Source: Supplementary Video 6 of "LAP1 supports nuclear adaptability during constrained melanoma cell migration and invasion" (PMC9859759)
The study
The authors compare human melanoma cell lines, including a pair from the same patient: WM983A, from the primary tumour, and WM983B, from a metastasis. They study the nuclear envelope and how cells move through narrow pores and collagen.

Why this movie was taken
It is part of the basic description of the nuclear envelope in living cells that have not been put through pores; a companion movie shows WM983A. Here a WM983B cell stably expresses GFP-NLS (green), a GFP carrying a nuclear localisation signal. It marks the nuclear interior and also reports the nuclear envelope barrier, since it can spread into the cytoplasm if the barrier is lost. No drug treatment is stated. Single panel, one channel, spinning disc confocal at 37°C. The printed clock runs from 0 to 898 min, about 2 min per frame; the legend instead mentions 5 hours, so the clock is used here. Scale bar 10 µm.

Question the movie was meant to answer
Do the shape of the nucleus and the distribution of GFP-NLS between nucleus and cytoplasm change over time, and if so when, how often and for how long?

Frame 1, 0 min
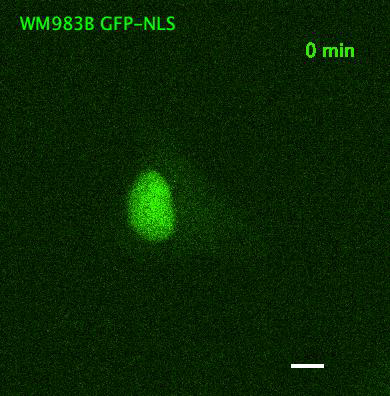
The nucleus of this metastasis-derived melanoma cell is holding GFP-NLS inside an apparently intact envelope. The reporter is highly concentrated in one nucleus about 14 by 21 µm, with only a faint haze in the cytoplasm, most of it on one side, so the nucleus probably sits off-centre in a spread cell whose edges are barely visible.

That gradient is a steady state. Importins recognise the NLS and carry GFP through the nuclear pores, RanGTP releases it inside, and the double membrane limits its return; some cytoplasmic signal is expected from new synthesis and slow leakage. Beneath the membranes, the lamina and chromatin resist deformation, while actin and microtubules push and pull from outside. In other cells, where the lamina is weak or the load high, the envelope can rupture: GFP-NLS floods the cytoplasm within minutes, then is re-imported after ESCRT-III and BAF help to reseal the hole. Mitosis also releases it, but with the whole nucleus disassembling.

The movie asks whether such losses occur here without pore confinement. At the start, the nucleus is a smooth, slightly tapered oval, with one gently flattened side facing most of the cytoplasm and no obvious bleb. One frame cannot exclude an earlier, repaired rupture.

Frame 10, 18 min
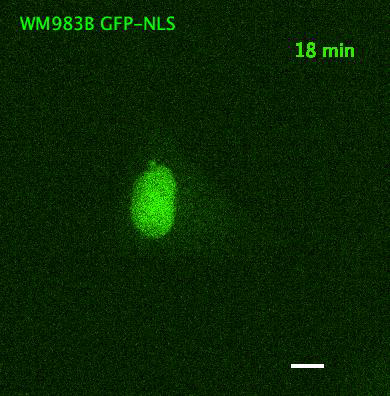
The nucleus has just pushed out a small bleb at one pole, while its envelope still appears to hold GFP-NLS. The knob, roughly 2 µm across, is visible at 18 min but not at 16 min, so it emerged, or came into the confocal plane, within about 2 min. Because it contains GFP-NLS, it is probably continuous with the nucleoplasm: in other cells, such herniations form where the lamina is thin or gapped and pressure from actomyosin compression pushes the membranes out. The lamina is not labelled here, so that cause is a guess.

The cytoplasmic haze has not clearly risen and the nucleus has not dimmed, which argues against a large rupture; a tiny puff of leaked reporter at the tip remains possible. Before this, the nucleus slowly changed from a tapered to a more even oval and shifted by about 1 µm toward that pole, consistent with modest cytoskeletal forces. Whether the bleb persists, retracts or bursts will show how weak this site is.

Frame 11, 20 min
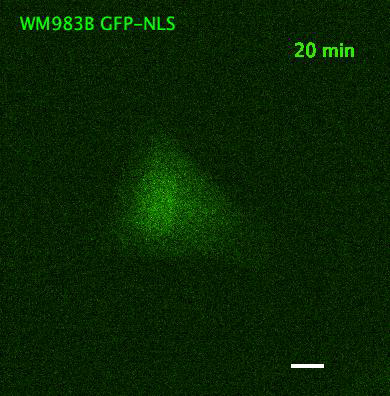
The nuclear envelope has lost its barrier, most likely by rupturing, and GFP-NLS has poured into the cytoplasm within one 2-min interval. The nucleus has dimmed sharply while the cytoplasm has brightened, outlining a roughly triangular, spread cell about 35–40 µm across; focus drift alone would not fill the cytoplasm this way.

The bleb seen at 18 min is no longer distinguishable. It is a plausible rupture site, since in other cells herniated membrane lacking lamina often bursts, but the opening itself was not caught. Free GFP crosses a cell in seconds, so an open hole could drain the nucleus this quickly.

A diffuse brighter zone remains where the nucleus was, perhaps from incomplete mixing, continuing import or a thicker cell centre. Mitotic envelope breakdown would also release the reporter, but the cell still looks spread rather than rounded, favouring rupture. Re-import into a single nucleus, without division, would settle it and show repair.

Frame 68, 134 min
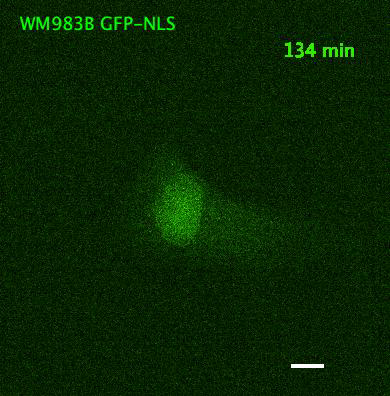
The nuclear barrier began to recover, failed again at 40 min, recovered more fully, and is now failing a third time. After 20 min, GFP-NLS returned to a single nucleus, which regained about a quarter of its post-rupture brightness by 38 min. Between 38 and 40 min it lost that gain and more as the cytoplasm brightened. Refilling then ran uninterrupted, clear by 76 min and levelling off around 110–130 min at about two-thirds of the original brightness. No division occurred, which supports rupture over mitotic breakdown. Loss takes minutes but recovery over an hour, because an open hole drains by diffusion while refilling needs a resealed envelope and importin-driven transport; in other cells BAF, LEMD2 and ESCRT-III complete the seal (PMC8657813), though none is labelled here.

A bleb came back at the same pole each time the nucleus refilled: at 36–38 min, gone at 40 min, then from about 90 to 132 min. At 134 min the bleb has lost half its signal while the main body has lost only about a fifth and the cytoplasm has risen. Reporter is therefore probably escaping through the bleb, although the opening is not resolved. A focus shift could dim the nucleus, but would less easily explain the cytoplasmic rise.

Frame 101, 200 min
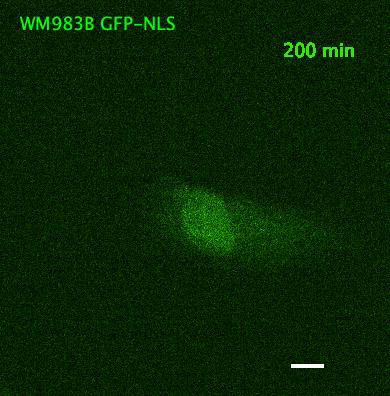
The envelope keeps failing and resealing: after the leak at 134 min it loses GFP-NLS at least twice more before 200 min. The first leak runs on to 136 min, leaving the nucleus at about half its 132-min brightness while the cytoplasm rises by about a third. The nucleus then refills, but drops abruptly at 160 and again at 186 min, each time within about 2 min and with a brighter cytoplasm; a smaller dip at 148 min may be another brief leak. These opposite changes favour leakage over focus shifts. Contrast climbs between losses but never regains its 116-min level, because each recovery is cut short after about 25 min. By 200 min the nucleus is refilling again.

A pointed bleb re-forms at the same pole before the losses at 160 and 186 min and fades with them. At 184 min it has dimmed by about a third while the main body has lost less than a tenth, which again points to the bleb as the leak site. In other cells, blebs are also persistent sites of repeated rupture (PMC13761373).

Meanwhile the nucleus moves about 9 µm toward the broad cytoplasmic side and tilts, while the cell becomes more elongated along that direction. Actomyosin and microtubules probably reposition the nucleus as the cell migrates or reshapes, and the same forces may strain its envelope.

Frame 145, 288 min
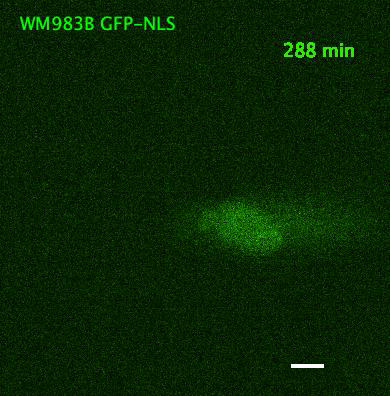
The nuclear envelope ruptures twice more, with repair between. The nucleus is still filling at 212 min, then loses nearly a third of its brightness by 214 min as the cytoplasm brightens. GFP-NLS re-accumulates from about 228 min and stays concentrated to 266 min while the cytoplasm fades, so the barrier holds and import continues for over half an hour. A second loss starts at 268 min and is complete by 270 min, and contrast is still low at 288 min. With the earlier losses at 160 and 186 min, the envelope now fails every 26–54 min, so each repair restores the barrier without removing the weakness.

During the refilled phase, the nucleus carries a bleb at its rear pole, joined by a narrowed neck and clear to 264 min. At 268 min it has lost about half its signal but the main body only about a fifth, so the bleb probably opens first, although the hole itself is not resolved. The bleb is visible again, about 4–5 µm across, at 288 min.

The nucleus advances about 12 µm toward the extending cytoplasm and turns its long axis along the cell. Migration forces, perhaps rear actomyosin contraction, may be squeezing nucleoplasm into the trailing bleb.

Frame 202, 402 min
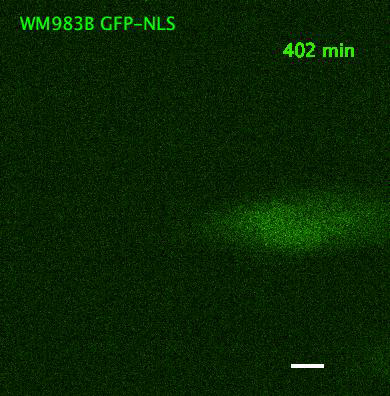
The nucleus first refills, then its envelope ruptures again at 310–312 min and recovers poorly afterwards. Up to 308 min GFP-NLS becomes more concentrated in the nucleus and the rear bleb is still attached, so import outpaces leakage. At 310 min the cytoplasm has already brightened and the bleb dims slightly while the main body holds; by 312 min the main body has lost more than a quarter of its signal and the bleb can no longer be resolved. This order again makes the bleb the likely rupture site, although blurring could also hide it.

Contrast sinks further to its lowest level around 344–366 min, with the nucleus only about twice as bright as the cytoplasm, then creeps up without clear separation by 402 min. After the 40-min rupture the nucleus was clear again within about 40 min; now the barrier may reseal incompletely, leak repeatedly or import more slowly. Some defocus may exaggerate the loss.

The nucleus advances roughly 15 µm with the elongated cell until about 352 min, then stops and drifts back about 3 µm. The leak therefore begins during migration, but low contrast outlasts that movement.

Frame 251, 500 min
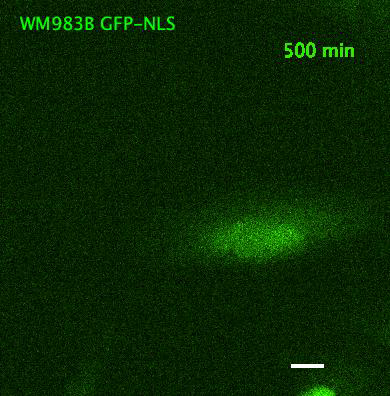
The envelope regains much of its barrier, though unevenly. GFP-NLS slowly rebuilds in the nucleus to 434 min, but between 434 and 436 min the nuclear edge blurs, the nucleus dims by about a tenth and the cytoplasm brightens by a similar fraction, most visibly beyond the old rear pole. That suggests a small leak, although a focus change could contribute. The dip lasts until about 450 min, and from 468 to 500 min the nucleus sharpens and brightens, as expected if import now outpaces leakage. So slow recovery after 312 min did not mean permanent failure.

The nucleus also reverses, moving about 5–8 µm back toward the former rear, mostly after 436 min, as cytoplasm withdraws from the former front. The cell is probably repolarising, and recovery continues during this movement, so displacement alone does not open the envelope. A shoulder beside a shallow notch at the former rear pole, hinted at by about 426–434 min and seen again at 500 min, may be a bleb at the old weak spot.

A neighbour's bright, partly visible nucleus has entered the field, but too little of its cytoplasm shows to judge its barrier.

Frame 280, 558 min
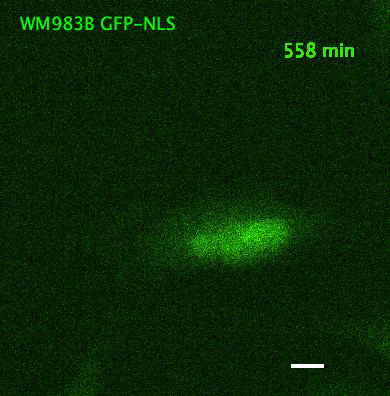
The envelope is holding well enough for import to keep outpacing leakage. GFP-NLS gradually builds up in the nucleus, most clearly after 528 min, with no sign of another release and no sustained rise in the cytoplasm. Refilling is still slow, about four hours after the large leak at 312 min.

The lobe suspected at 500 min now looks like a real bleb. It persists from 510 min on, about 5 µm across, and its notch deepens as the nucleus becomes slimmer and slightly tilted. It fills with reporter alongside the nucleus, so it is probably still connected and not leaking much. A bleb can therefore last close to an hour without a visible burst.

The nucleus moves another 6 µm or so toward the former rear, where cytoplasm now extends, while the former front retracts. This supports repolarisation and puts the bleb at the leading pole, so rear contraction alone is unlikely to maintain it. The opposite half of the nucleus is brighter at 558 min, perhaps because it is thicker or better focused.

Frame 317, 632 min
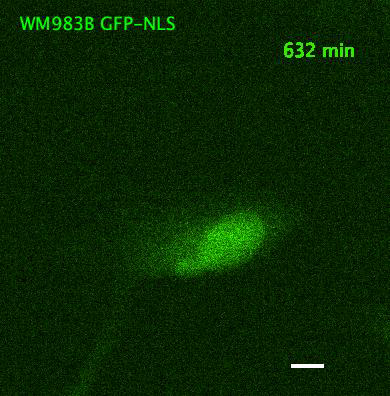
The envelope keeps most of its barrier while the nucleus changes shape. GFP-NLS stays concentrated in the nucleus, apart from a gradual dimming of about a fifth between 578 and 592 min that reverses by 600 min. The cytoplasm near the nucleus changes little during that dip, and the loss takes over 10 min instead of one frame, so thinning or a small focus shift is more likely than rupture, though a slow leak is possible. Since the small loss at 436 min there has been no abrupt release. Reporter persists in the cytoplasm around the bleb, so clearance is incomplete or some leakage continues.

The main body becomes shorter and broader and tilts by roughly 20°, while its trailing end advances about 7 µm and the bleb tip only about 4 µm. The nucleus is therefore compacting as it follows the leading cytoplasm, probably under changing actomyosin or microtubule forces. The bleb narrows into a tapered extension, dimmer than the main body by 620 min but still distinct at 632 min. Its dimness probably reflects thinness, though a constricted neck or local leak is possible. This weak spot has now lasted about two hours without a visible burst, so blebbing alone does not predict imminent rupture.

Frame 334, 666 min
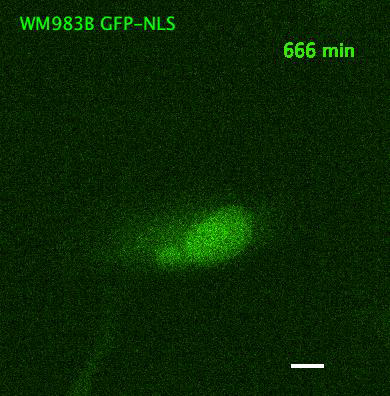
The nucleus is constricting where its bleb joins the main body, while the envelope still keeps most of its barrier. The tapered extension rounds up into a lobe about 6–7 µm across. A dimmer waist is suggested by 648 min and clear by 660–666 min. The lobe stays above the cytoplasmic level throughout, so it still retains GFP-NLS. That weakens the earlier idea of a local leak at the bleb; its dimness more likely reflects thinness.

The bleb tip advances about 6 µm with the leading cytoplasm and the rear of the nucleus only about 4 µm, so the lobe is drawing away from the main body. Cytoskeletal pulling, or resistance from a stiffer lamina at the neck, could explain this. A thin, unresolved nucleoplasmic bridge probably remains, though separation into a micronucleus-like body cannot be excluded. The main body stays concentrated and the cytoplasm shows no sustained rise, so even this strain has caused no evident large rupture.

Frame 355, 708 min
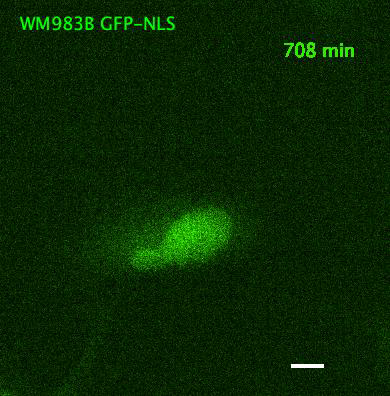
The nucleus is travelling as one unit with its bleb, and the envelope is still holding GFP-NLS. Main body and lobe keep the same arrangement while moving steadily toward the leading cytoplasm, the bleb tip by about 8 µm and the rear of the nucleus by about 6 µm. That is roughly 10 µm per hour, with no sudden jump, as expected if the cytoskeleton draws the nucleus along during migration.

The lobe lengthens slightly and becomes somewhat brighter and better defined, especially from 694 min. By 708 min reporter-filled nucleoplasm seems to run through the waist, which favours a bridge over the separation considered at 666 min, although blur could join two close bodies and a sealed lobe could import by itself. Pinching has therefore not clearly progressed.

The nucleus does not dim and the cytoplasm shows no sustained rise, so neither the constriction nor the movement has caused a visible rupture. Some haze persists ahead of the nucleus. This weak spot has now lasted over three hours, probably stabilised rather than about to burst.

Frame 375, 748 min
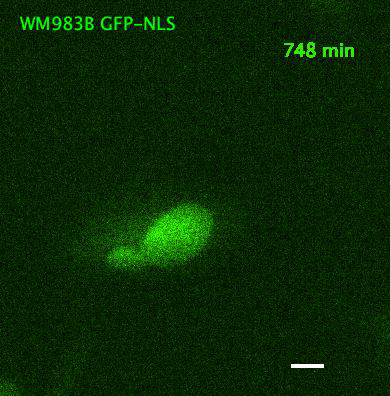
The envelope is still holding GFP-NLS while the nucleus keeps migrating with its bleb at the front. The main body stays bright, perhaps slightly brighter by 748 min, and the cytoplasm shows no sustained rise, so import at least balances any leakage. The remaining haze, mostly on the leading side, means the reporter is not fully cleared from the cytoplasm.

The bleb tip advances about 7 µm and the rear of the nucleus about 5 µm, close to the previous pace. The main body tilts a little more steeply, and the lobe becomes rounder, with a deeper notch and a dimmer waist from about 734 min. This partly reverses the filled-in waist at 708 min, so the neck probably narrows and widens as cytoskeletal forces shift, rather than pinching off steadily. Faint signal still spans it at 748 min, favouring a thin bridge, though blur leaves separation possible. The lobe remains above the cytoplasmic level, so even this strained region has an effective barrier.

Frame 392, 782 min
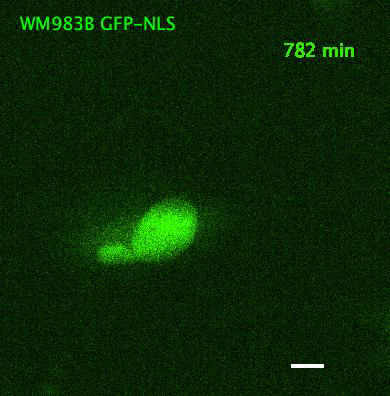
The nucleus is concentrating GFP-NLS further while its envelope holds, now more than five hours without a clear large release. The main body brightens gradually, most obviously at 776–782 min, and the lobe also gains signal without a matching cytoplasmic rise. Import is therefore probably still outpacing leakage, although slight nuclear shrinkage, thickening or better focus could contribute. The faint haze on the leading side persists, so some reporter still remains outside.

The rear of the nucleus advances about 5 µm but the bleb tip only about 3 µm, slower than before, as the main body becomes slightly shorter and rounder. As around 600 min, the nucleus is compacting toward its leading end, probably under shifting cytoskeletal forces. The lobe is rounder around 760–764 min and flatter by 782 min, still with a narrow waist. These reversible changes fit a deformable herniation on a thin bridge, but blur still prevents ruling out separation. If it has separated, the lobe must be maintaining its own barrier and import.

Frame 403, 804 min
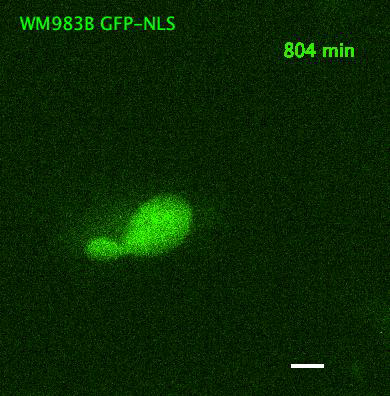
The nucleus is being drawn out toward its bleb while the envelope keeps its barrier. The bleb tip advances about 4 µm but the rear of the nucleus only about 1.5 µm, reversing the compaction seen up to 782 min, and the main body changes from a blunt oval to a teardrop tapering into the neck. This suggests that pull at the leading side, or resistance at the rear, is stretching nucleus and bleb together, though actin and microtubules are not labelled.

The main body dims slightly from about 790 min, but the cytoplasmic haze does not rise, so thinning during stretch or a small focus change is more likely than leakage. That also means the brightening at 782 min may have been partly compaction or focus rather than import.

The lobe becomes rounder and stays well above the cytoplasmic level. Its waist looks faint around 790–796 min, but signal spans it at 804 min, again favouring a flexible bridge over progressive pinching, within the limits of blur.

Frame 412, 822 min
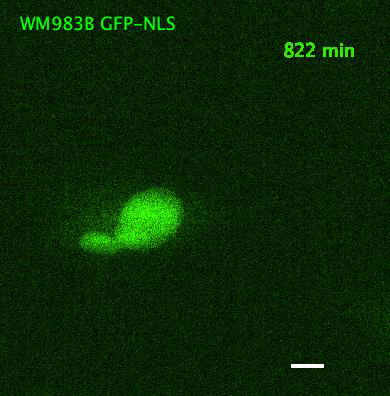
The nucleus is recoiling slightly from the stretch seen at 804 min, and its envelope still holds GFP-NLS. Its rear advances about 3 µm while the bleb tip moves only about 2 µm, and the wide end of the teardrop becomes rounder, leaving a narrower foot that runs into the neck. Stretching and compaction therefore seem to alternate, perhaps as cytoskeletal pull shifts between the front and rear of the nucleus. The whole nucleus also shifts about 2 µm sideways, though stage drift cannot be excluded without a fixed reference.

The main body is slightly brighter from 816 min, as the recoil thickens it or focus improves. The cytoplasmic haze does not rise, so the modest dimming before 804 min was indeed probably not leakage. The lobe flattens and looks dimmer at 820 min, then partly recovers by 822 min, too briefly to count as a release. Signal still spans the waist, so the bleb probably remains connected, more than five hours after it was recognised at the old weak spot.

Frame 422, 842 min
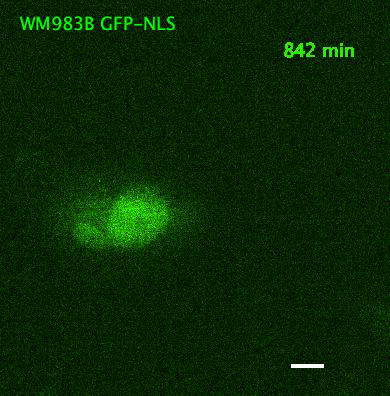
The envelope has probably ruptured again, the first abrupt loss since the small one at 436 min and the clearest since 312 min. Main body and lobe hold GFP-NLS through 840 min, but at 842 min the main body dims by about a fifth and the lobe by about 30%, while the cytoplasm brightens by about a quarter, still measurably several micrometres from the nucleus. The slightly blurrier edges suggest some defocus, but that distant cytoplasmic rise favours leakage. Main body and lobe both remain well above the cytoplasm, so the loss is partial or still under way.

The lobe stays clearly visible, unlike the small blebs lost at 20 and 312 min. Its simultaneous and proportionally larger loss fits a connected nucleoplasm draining through one hole, perhaps in the lobe, though the opening is unresolved and a thinner lobe would also suffer more from defocus. Up to 840 min the rear advances slightly more than the bleb tip, and the lobe then looks fuller, so compaction may have raised pressure there; similar compaction earlier caused no release. The 708-min idea of a stabilised weak spot now needs qualifying: it was long-lived, but perhaps not safe.

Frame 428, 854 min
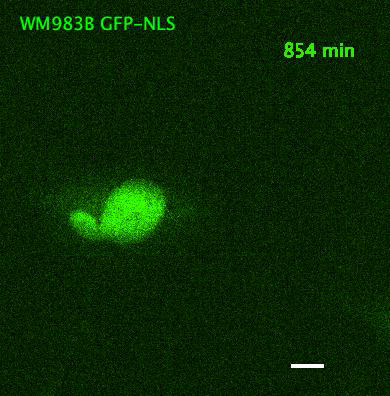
The nucleus regains its GFP-NLS contrast within about 8 min, so any envelope opening at 842 min was small and closed quickly. Main body and lobe brighten together from 844 min and level off by about 850 min, while the surrounding cytoplasm fades more slowly, as expected if import refills a resealed nucleus.

Two signs help separate leakage from focus. The nuclear edges are sharp again by 846–848 min, yet the cytoplasm several micrometres away stays raised until at least 854 min, which favours real escape of reporter. But the nucleus brightens several times faster than in the sustained refilling after earlier ruptures at a similar cytoplasmic level, so a return to focus probably supplies part of the recovery. A brief partial leak with some defocus therefore fits best, without being proven.

The lobe recovers at nearly the same pace as the main body, with signal still spanning the lower side of the waist, which fits a shared nucleoplasm but does not prove it. The lobe becomes slimmer and its notch clearer, while the nucleus advances only about 1–2 µm, so no strong new strain is evident.

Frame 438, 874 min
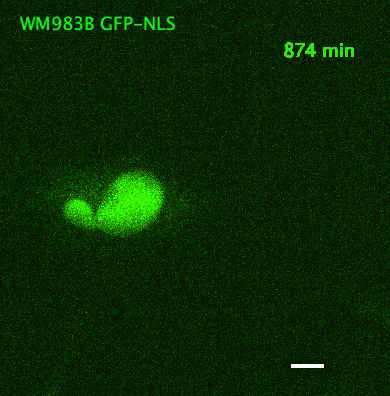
The nuclear envelope is holding GFP-NLS again, with no new release in the 20 min after the 854-min recovery. The main body stays concentrated and is slightly brighter from about 868 min, while the leading-side cytoplasmic haze does not rise. That fits continued import after a small, resealed leak, but also better focus or a thicker nucleus, so the cause of the 842-min dimming remains open.

The lobe fills out from a slim, slanted body into a rounder, brighter one, mostly from 864 min, without an obvious loss of signal from the main body. It probably takes up a little nucleoplasm or thickens as local pressure shifts. Its tip advances nearly 2 µm while the rear of the nucleus barely moves, and the main body tapers toward the waist, another mild stretch. Faint signal along the lower side of the waist still favours a narrow bridge. Main body and lobe also shift together about 2 µm sideways, through cell movement or stage drift.

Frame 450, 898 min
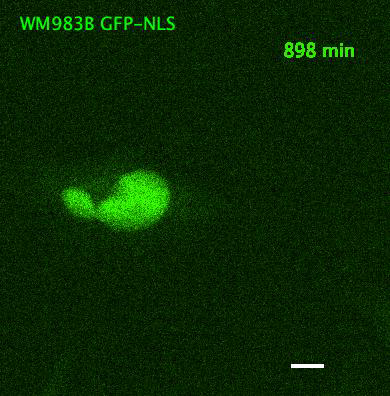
The envelope is holding GFP-NLS as the movie ends, while the nucleus bends into a bean shape. From 882 min an indentation deepens in one flank of the main body, next to the lobe, and the opposite pole rounds out. Actin or microtubules probably press or pull unevenly there, although a chromatin fold or change in height is possible. The lobe becomes longer and more slanted, its tip advancing about 1.5 µm by 886–890 min before easing back, while the rear of the nucleus retreats nearly 2 µm. Nuclear advance has therefore stalled in a mild stretch, without a cytoplasmic rise. Faint signal at the waist still fits a narrow bridge, unproven.

Overall, this unconfined nucleus lost its barrier abruptly about eight times in the first 312 min, each time after a bleb had formed at one pole, with refilling over minutes to hours; smaller dips at 148 and 436 min may be minor leaks, and 842 min was probably a brief partial one. The bleb also lasted for hours without an evident release, so it marks the probable weak site but does not by itself predict when rupture occurs.

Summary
Importins concentrate GFP-NLS in the nucleus and an intact envelope limits its return, so reporter in the cytoplasm records barrier loss, and nuclear refilling records resealing plus import. This unconfined WM983B nucleus began as a smooth, filled oval. It formed a small bleb at 18 min and lost its contrast by 20 min, almost certainly by rupture, since it later refilled as one nucleus without division. Seven more abrupt losses followed, at 40, 134–136, 160, 186, 214, 268–270 and 312 min, each with a cytoplasmic rise and each after a bleb had formed again at one pole. Refilling between them was partial, and recovery after 312 min took hours. Apart from a small dip at 436 min, the nucleus then kept refilling until 842 min, when it probably leaked partly and recovered within about 8 min. Meanwhile the cell migrated one way, stopped near 352 min, clearly reversed after about 440 min, and carried a persistent bleb that became a lobe on a narrow waist by 666 min. The nucleus ended bean-shaped, with both main body and lobe filled.

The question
Yes, both change. Shape changes from an oval (0 min) to a blebbed nucleus (18 min, then intermittently to 310 min), a constricted one (666 min), a teardrop (804 min) and a bean with a lobe (898 min). GFP-NLS leaves the nucleus abruptly about eight times by 312 min, each loss taking roughly 2–4 min; from 134 min they recur every 26–54 min. Dips at 148 and 436 min are small, and 842 min may combine a leak with defocus. Refilling was cut short after 18 min by the second rupture, then ran for about 90 min after 40 min without regaining the starting contrast, lasted about 25–50 min between later losses, and took hours after 312 min. These are refilling times, not how long holes stayed open. The pattern of repeated loss is well supported, but one cell in one plane leaves the smaller events and the repair times uncertain.

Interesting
First, large ruptures cluster early, followed by hours without one. The envelope may have been reinforced, or load, perhaps including light stress, may have fallen. Confidence in the pattern is high, in any cause low. Imaging many cells with labelled lamins, BAF and actin, at varied light doses, would test this.

Second, the bleb is the likely leak site. At 134, 184 and 268 min it lost a third to a half of its signal while the main body lost much less, and a bleb probably at the same pole later led after the cell reversed. This fits a lasting local lamina defect; in other cells blebs are plastic deformations that rupture repeatedly (PMC13761373). Confidence is moderate, because the opening is unresolved and blur interrupted tracking. A marker such as BAF at the bleb, lamin A and B1 imaging, and photobleaching the lobe would test the site, the defect and the bridge.

Third, the nucleus's outline, lobe included, is about 40% larger at 898 than at 0 min. It may have grown through the cell cycle, or flattened; confidence is low from one plane. Z-stacks with a cell-cycle reporter would separate these.

